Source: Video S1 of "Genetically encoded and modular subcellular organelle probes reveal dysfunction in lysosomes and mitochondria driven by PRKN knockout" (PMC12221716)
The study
The authors built a modular set of lentiviral fluorescent reporters targeted to the nucleus, lysosomes or mitochondria, and used them in human stem cell-derived astrocytes and neurons with or without PRKN, a gene linked to early-onset Parkinson's disease that encodes an E3 ubiquitin ligase.

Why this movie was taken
It compares mitochondria in axons of two genotypes, named by on-screen labels: wild type (PRKN+/+), shown in the first frame, and PRKN knockout (PRKN-/-), shown in the last; they appear to follow one another rather than sit side by side. Midbrain organoids were placed on a plate so that axons grew out, and filmed at day 164 of differentiation. Green is COX8A-Emerald, a fluorescent protein targeted to mitochondria; axons themselves are not separately labelled. The caption gives one image every 10 s over 1 h, sped up 70x, though the main text says several minutes. No clock is shown. Scale bar 25 µm. The frames do not mark which way the cell bodies lie.

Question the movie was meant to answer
How do mitochondria behave along axons over time, and does this differ between neurons with and without PRKN?

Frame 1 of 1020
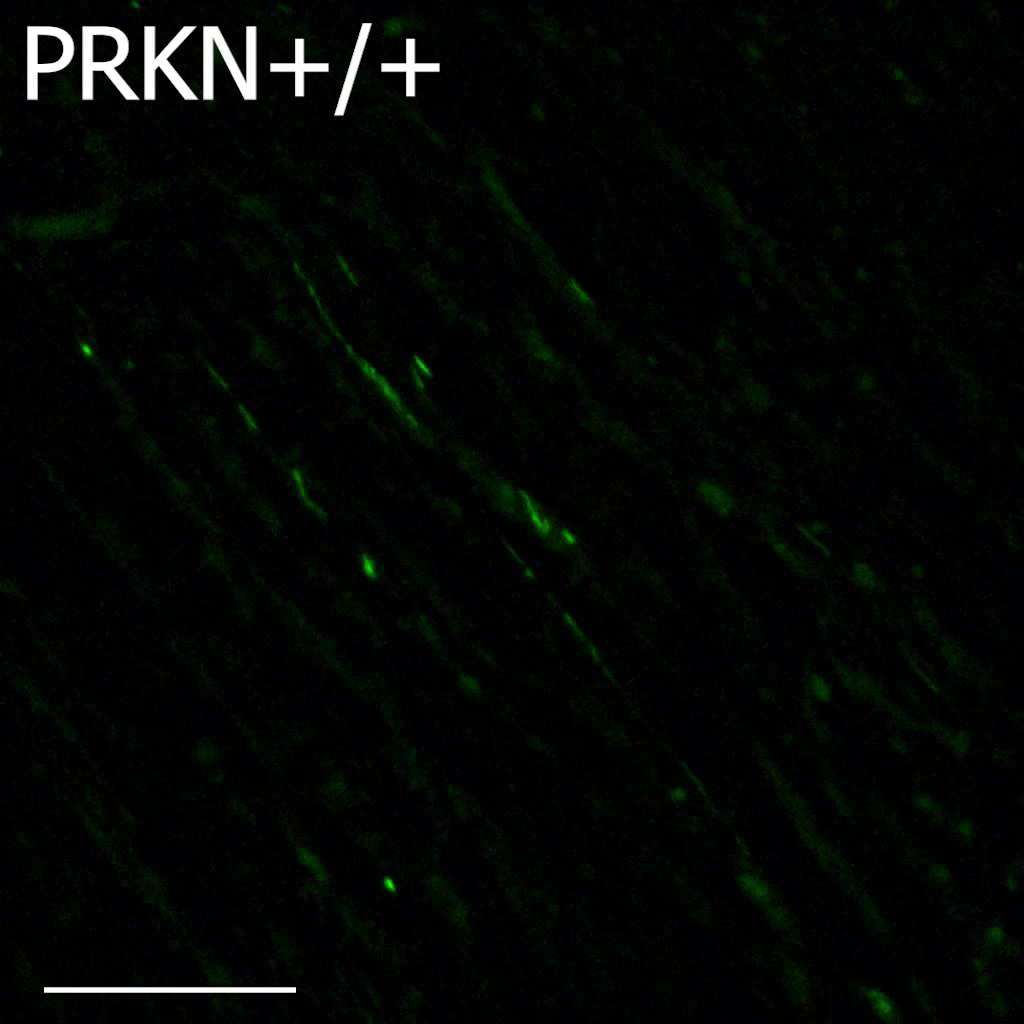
These wild-type human neurons have sent axons out of a midbrain organoid as a roughly parallel bundle. The axons are unlabelled, so COX8A-Emerald, carried into the mitochondrial matrix by its targeting sequence, reveals their courses only where mitochondria line up in rows. An axon needs mitochondria far from the soma for ATP and calcium buffering. In other neurons, kinesin-1, coupled through Miro and TRAK, carries them outward along microtubules and dynein brings them back, while many stay docked for long periods. PRKN encodes parkin, which PINK1 activates on damaged mitochondria; parkin ubiquitinates outer-membrane proteins, including Miro and mitofusins, which can arrest a mitochondrion and mark it for mitophagy. The experiment therefore asks whether losing parkin changes how axonal mitochondria move, or their shape and number.

At the start, the wild-type axons hold separate mitochondria spaced along their length, from compact bodies of about 1–2 µm to rods of about 5 µm, all aligned with the axon. A longer stretch of about 20 µm may be one elongated mitochondrion or several end to end. Broader, dimmer patches are probably mitochondria in out-of-focus axons or swellings. A single frame cannot show which are moving, and without soma position, outward and returning traffic cannot be told apart.

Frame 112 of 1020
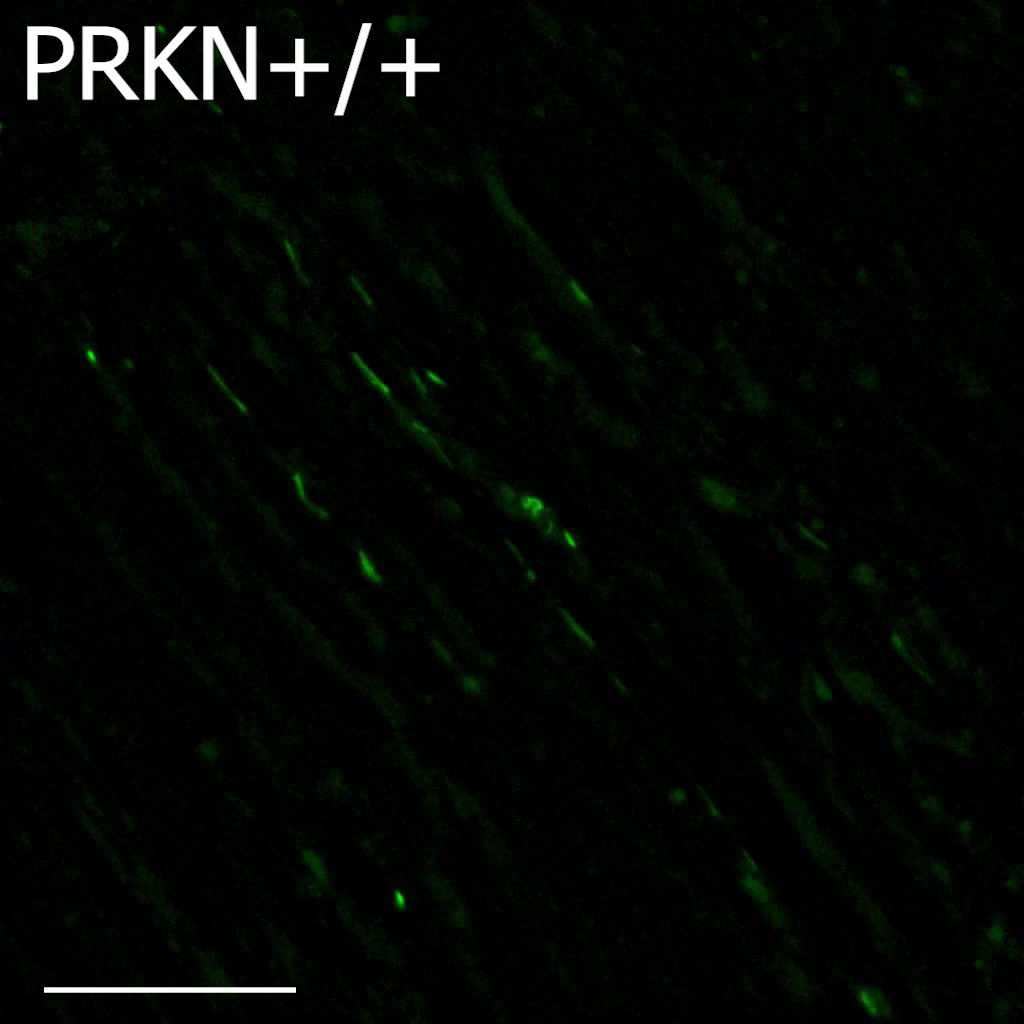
Wild-type axons run a mixed population of mitochondria: most are docked or creep a few micrometres, but one already makes a long run. On the far side of the bundle, a thin mitochondrion enters from beyond the field, covers about 10 µm in some 15 frames and reaches a dim rod, lining up with it. The pair then creeps several micrometres further the same way. Nearby docked bodies keep their places, so bulk drift does not explain this, and a motor pulling along a microtubule probably does. Other rods shift only about 1–2.5 µm. In the near-side row, one small mitochondrion sits for a while, then shifts about 4 µm and dims, probably leaving sharp focus as it moves.

The roughly 20 µm stretch noted earlier has parted. Its thin arm slides away from the bright portion, then shortens to a separate rod, leaving a widening gap. Overlapping mitochondria pulling apart, Drp1-mediated fission or loss of focus could each explain this. In a neighbouring axon, two end-to-end pieces become one continuous rod of about 7 µm, possibly by fusion, though close contact would look alike. Mitochondria within a probable swelling curl into a compact loop without leaving it. Nothing here shows parkin at work.

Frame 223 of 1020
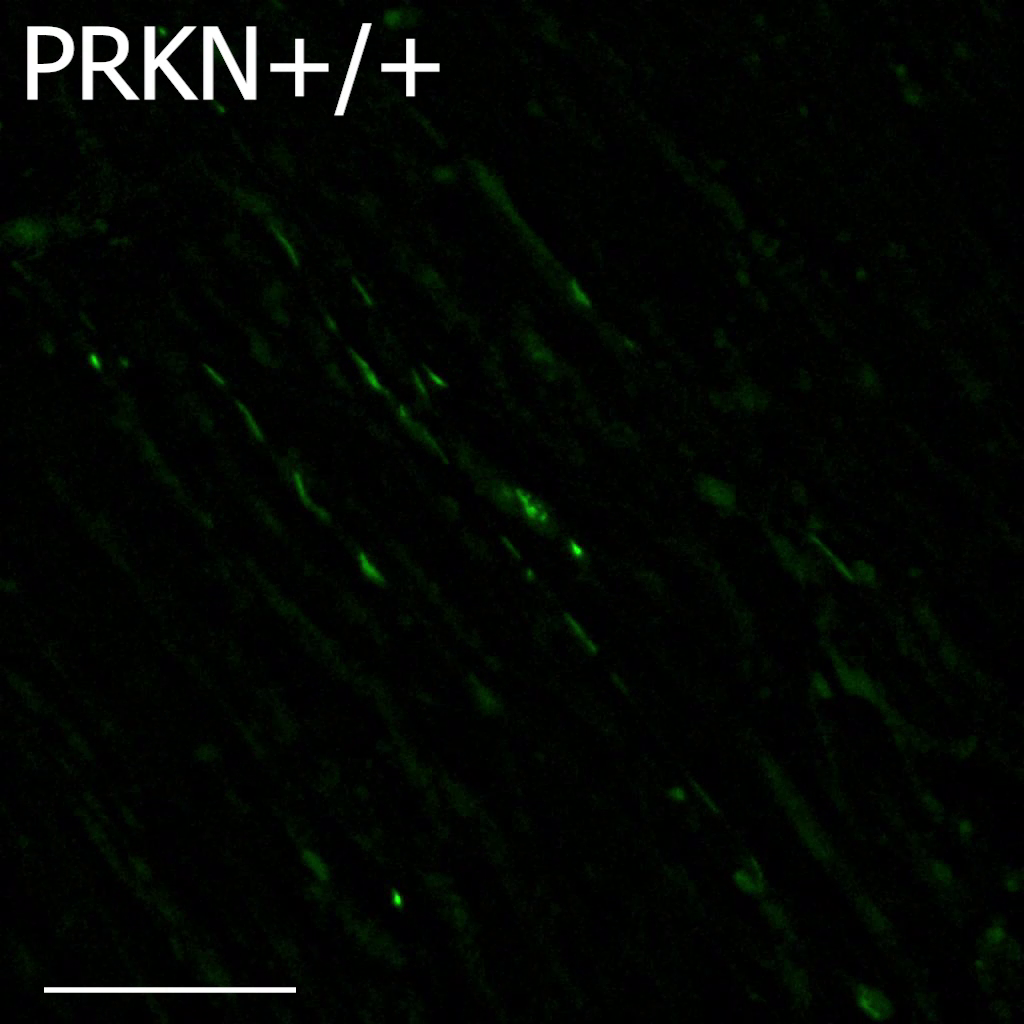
Wild-type axons keep most mitochondria docked, but one makes a fast, long run. On the far side of the bundle, a thin mitochondrion draws out ahead of the rod that formed there, slides to the next rod, pauses alongside it for several frames, then passes on and fades from view, covering about 30 µm in some 30 frames. This stop-and-go course fits motor pulling interrupted by brief capture or crowding. The compact body left behind follows more slowly for about 5 µm while the next rod backs toward it, and the two meet in one continuous stretch, by fusion or end-to-end contact.

Elsewhere motion is local: the compact body just beyond the swelling edges about 1.3 µm away from it, and a rod in a neighbouring axon slips nearly 2 µm the other way. The mitochondria in the probable swelling pack into a clump, then reopen into a branched tangle, so they are still remodelling, which weakens any reading of the earlier loop as one-way collapse or damage.

The 7 µm rod that had looked joined parts again into two pieces about 2 µm apart, which argues against lasting fusion. A small mitochondrion also leaves the end of the long bright row and moves about 4 µm off. None of this identifies parkin's role.

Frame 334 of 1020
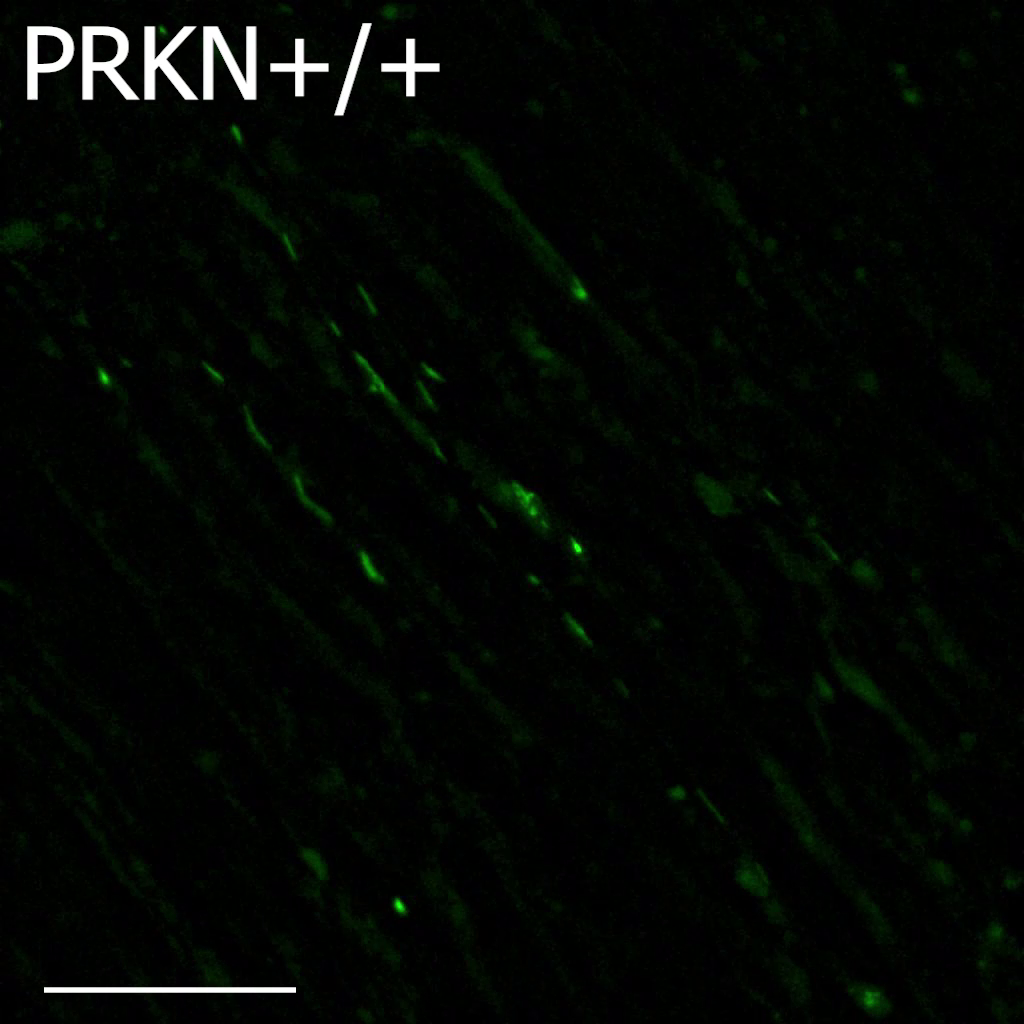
Wild-type axons still keep most mitochondria docked, but several make short runs in both directions, starting at different times. A compact body at the bundle's near edge barely moves at first, then slides about 2 µm past a dim neighbour that stays put. In another axon, a small mitochondrion advances about 3 µm and stops. Beside the swelling, a short rod holds its place until late, then shifts over 3 µm the opposite way. Because pauses and runs are independent, each mitochondrion is probably released from its anchor locally, with kinesin or dynein engaging briefly.

The continuous far-side stretch slides about 6 µm the way that short rod went, thins and contracts, then separates in two. The compact leading piece goes on while the fainter one turns back toward the original site, leaving about 7 µm between them. Opposing motors pulling one mitochondrion until Drp1 cuts it could do this, but so could two overlapping mitochondria released from each other. Farther along, another rod slips about 5 µm into contact with a docked one.

In the near-side row, a dim mitochondrion begins moving late. Two end-to-end stretches before the swelling now form a nearly continuous line, by fusion or mere contact. The swelling's tangle clumps and reopens again, supporting reversible remodelling.

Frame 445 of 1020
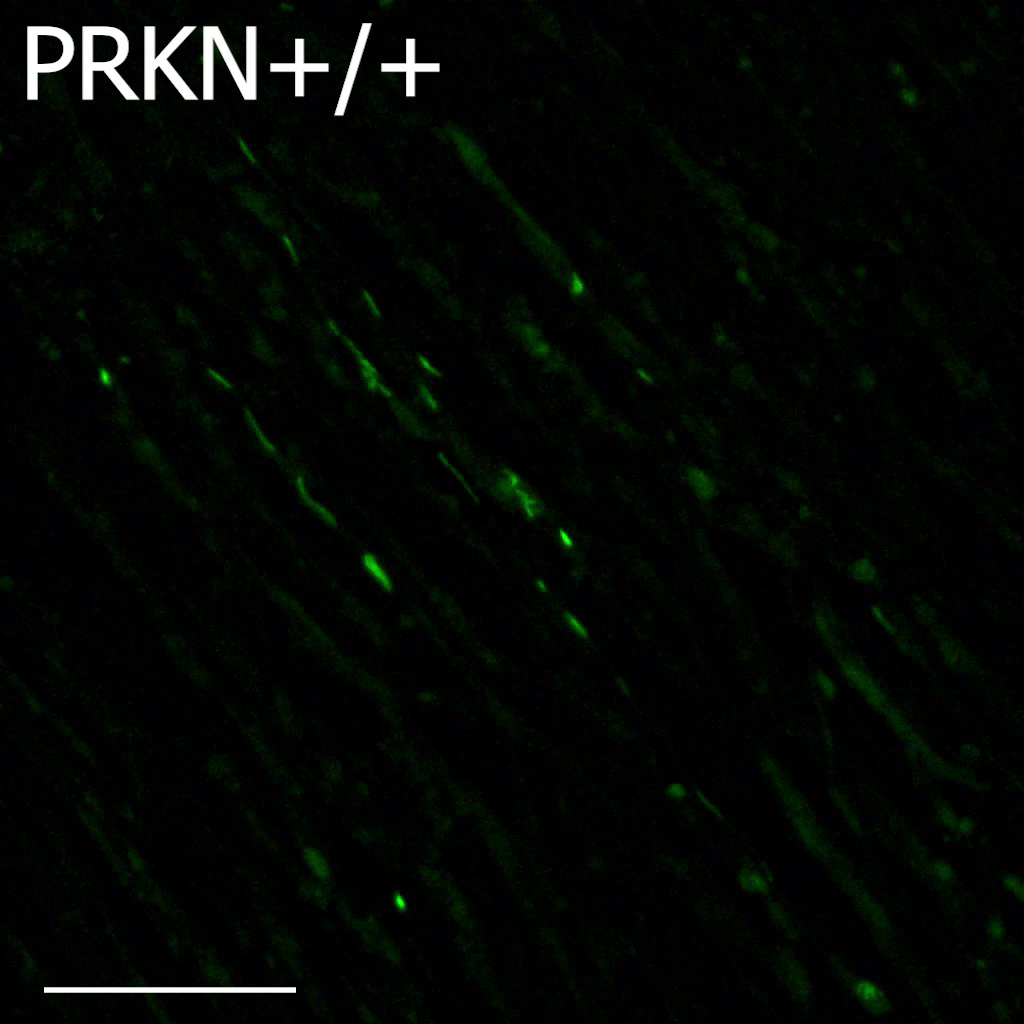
Wild-type axons now carry mitochondria over long distances in both directions. The leading far-side piece keeps going in its earlier direction, covering about 17 µm and speeding up midway before slowing. The piece it parted from runs the opposite way for about 9 µm, then docks. Two fragments of one stretch moving apart suggests each engaged a different motor, kinesin or dynein depending on where the soma lies. Near the bundle's near side, a thin mitochondrion also travels opposite to the leading piece, passing a bright compact body with a short pause and covering about 25 µm in some 16 frames while that body stays put.

In the near-side row, a thin rod travels about 10 µm in the leading piece's direction, reaches a docked body, lines up with it, then merges into it. The body ends broader and brighter, consistent with mitofusin-mediated fusion, though overlap in one narrow axon would look alike. The uppermost rod moves about 2 µm the opposite way.

Before the swelling, the far end of the continuous line breaks off and slides toward the incoming short rod. They meet head-on and form a thin mitochondrion or end-to-end pair of about 6–7 µm. The earlier join was therefore not lasting, and a new partner replaces the old, whether by contact or fusion.

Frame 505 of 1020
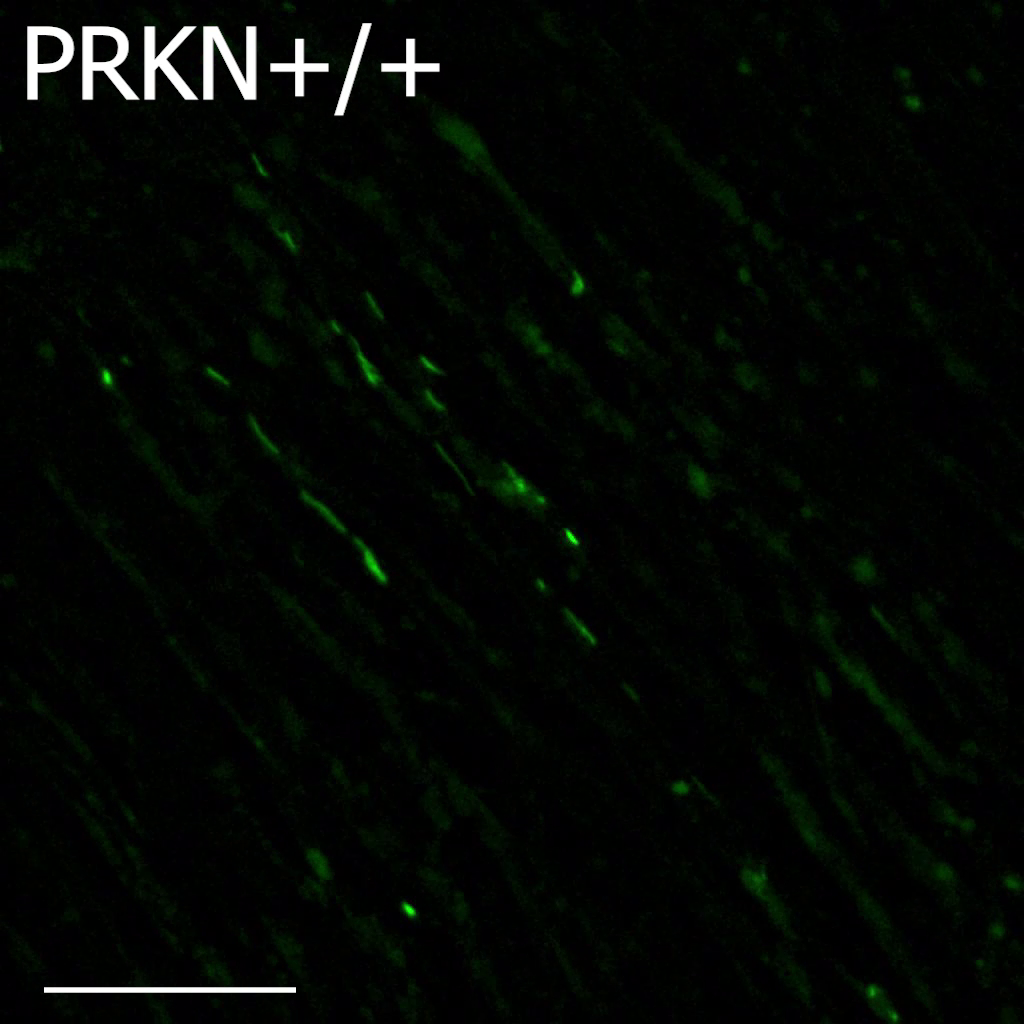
The wild-type axons go back to mostly local movement. The far-side traveller slows, creeping about 4 µm more in its earlier direction, then stops within a broad dim patch and loses its sharp outline. It may have entered a swelling or gone out of the focal plane. The piece that ran the other way stays docked. The uppermost rod first slips back a little over 1 µm, then resumes its earlier direction and advances about 2–3 µm in steps. Such brief reversal within one axon suggests that this mitochondrion is exposed to opposing kinesin and dynein activity, or that tension on it changes. A compact body lower in the bundle, passed earlier by a fast traveller, creeps about 1 µm late on.

In the near-side row, the broad body from the apparent merger gradually narrows and lengthens toward its neighbour. The neighbouring rod also advances slightly, so a gap of about 4 µm nearly closes. The body may be stretching as one fused mitochondrion, but two overlapping ones sliding apart would look the same, so fusion remains unproven. The new end-to-end contact is likewise not evidence of fusion.

The swelling's tangle packs down again, still without leaving.

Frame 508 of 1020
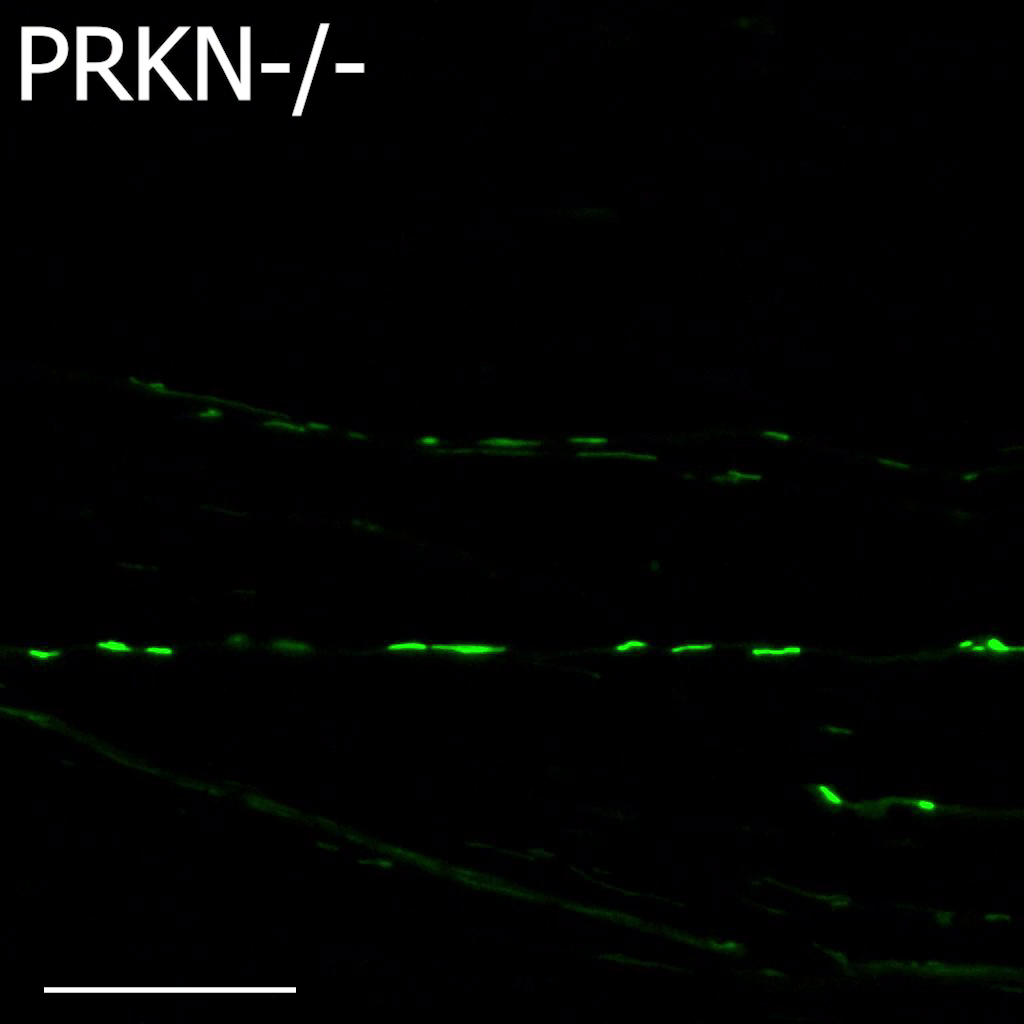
The movie now switches to axons of PRKN-/- neurons, a separate field, so the differences from the previous view are not changes within the wild-type axons. Without parkin, these neurons still supply their axons with mitochondria: separate rods, mostly about 2–5 µm long, spaced along the central axon with bare stretches of up to about 16 µm. Neither widespread fragmentation nor a continuous network is evident. Another axon or narrow bundle holds similar rods in closely parallel rows, plus a thin, roughly 13 µm stretch. Parkin-independent mitophagy or slow turnover may help maintain this population, but a snapshot cannot show that.

A long, dim strand elsewhere probably combines defocused mitochondria with diffuse reporter. In the central axon, a narrow gap now shows within an 11–12 µm stretch, too small and brief to call fission. The rods otherwise hold position, but this interval is too short to judge transport. Sparser axons, cleaner focus and possibly different reporter expression preclude attributing appearance to genotype.

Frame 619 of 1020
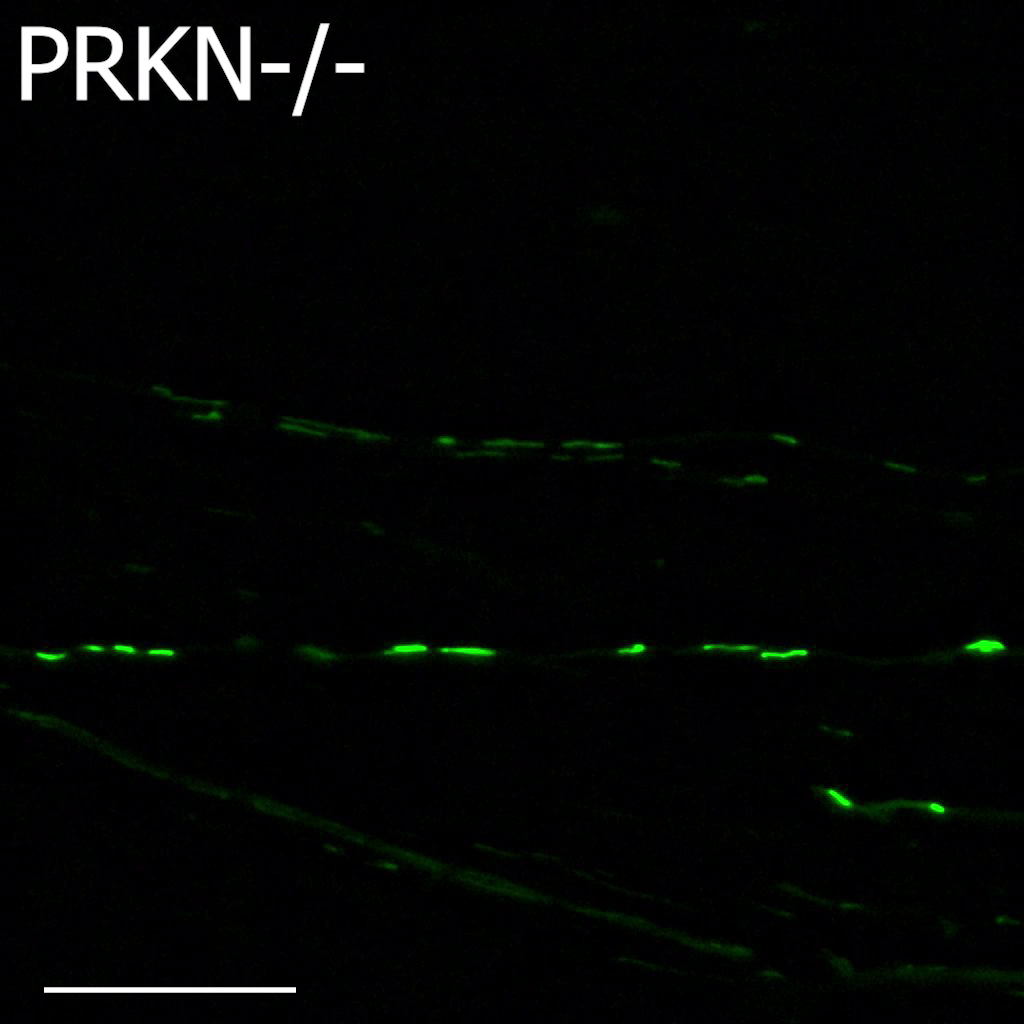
Axons without parkin keep most mitochondria docked while a few travel and change shape, so these behaviours do not require parkin. In the central axon, one rod edges back toward its neighbour, jumps over 3 µm forward, returns, then jumps forward again, ending longer. The rods either side hold still apart from a small shared drift, so opposing kinesin and dynein are probably pulling it in turn.

Small mitochondria also run toward the far cluster. One leaves the narrow-gap pair early, reappears about 7 µm on, pauses and is gone. Another enters from the edge of view, passes a docked rod, travels about 10 µm and lines up with the next rod, which therefore looks longer. By the end the two have parted, so contact or brief fusion fits better than fission of a single rod. Late on, a thin piece draws out of a dim body and slides about 5 µm to the pair.

The pair itself closes into a continuous stretch and then opens by about 1 µm. Repeated contact, a thin stretched link or fast fusion and fission remain possible. The cluster packs into one compact body. In the parallel rows, a thin stretch of about 8 µm gives way to shorter pieces, one slightly farther on, and the 13 µm stretch opens a gap of about 5 µm.

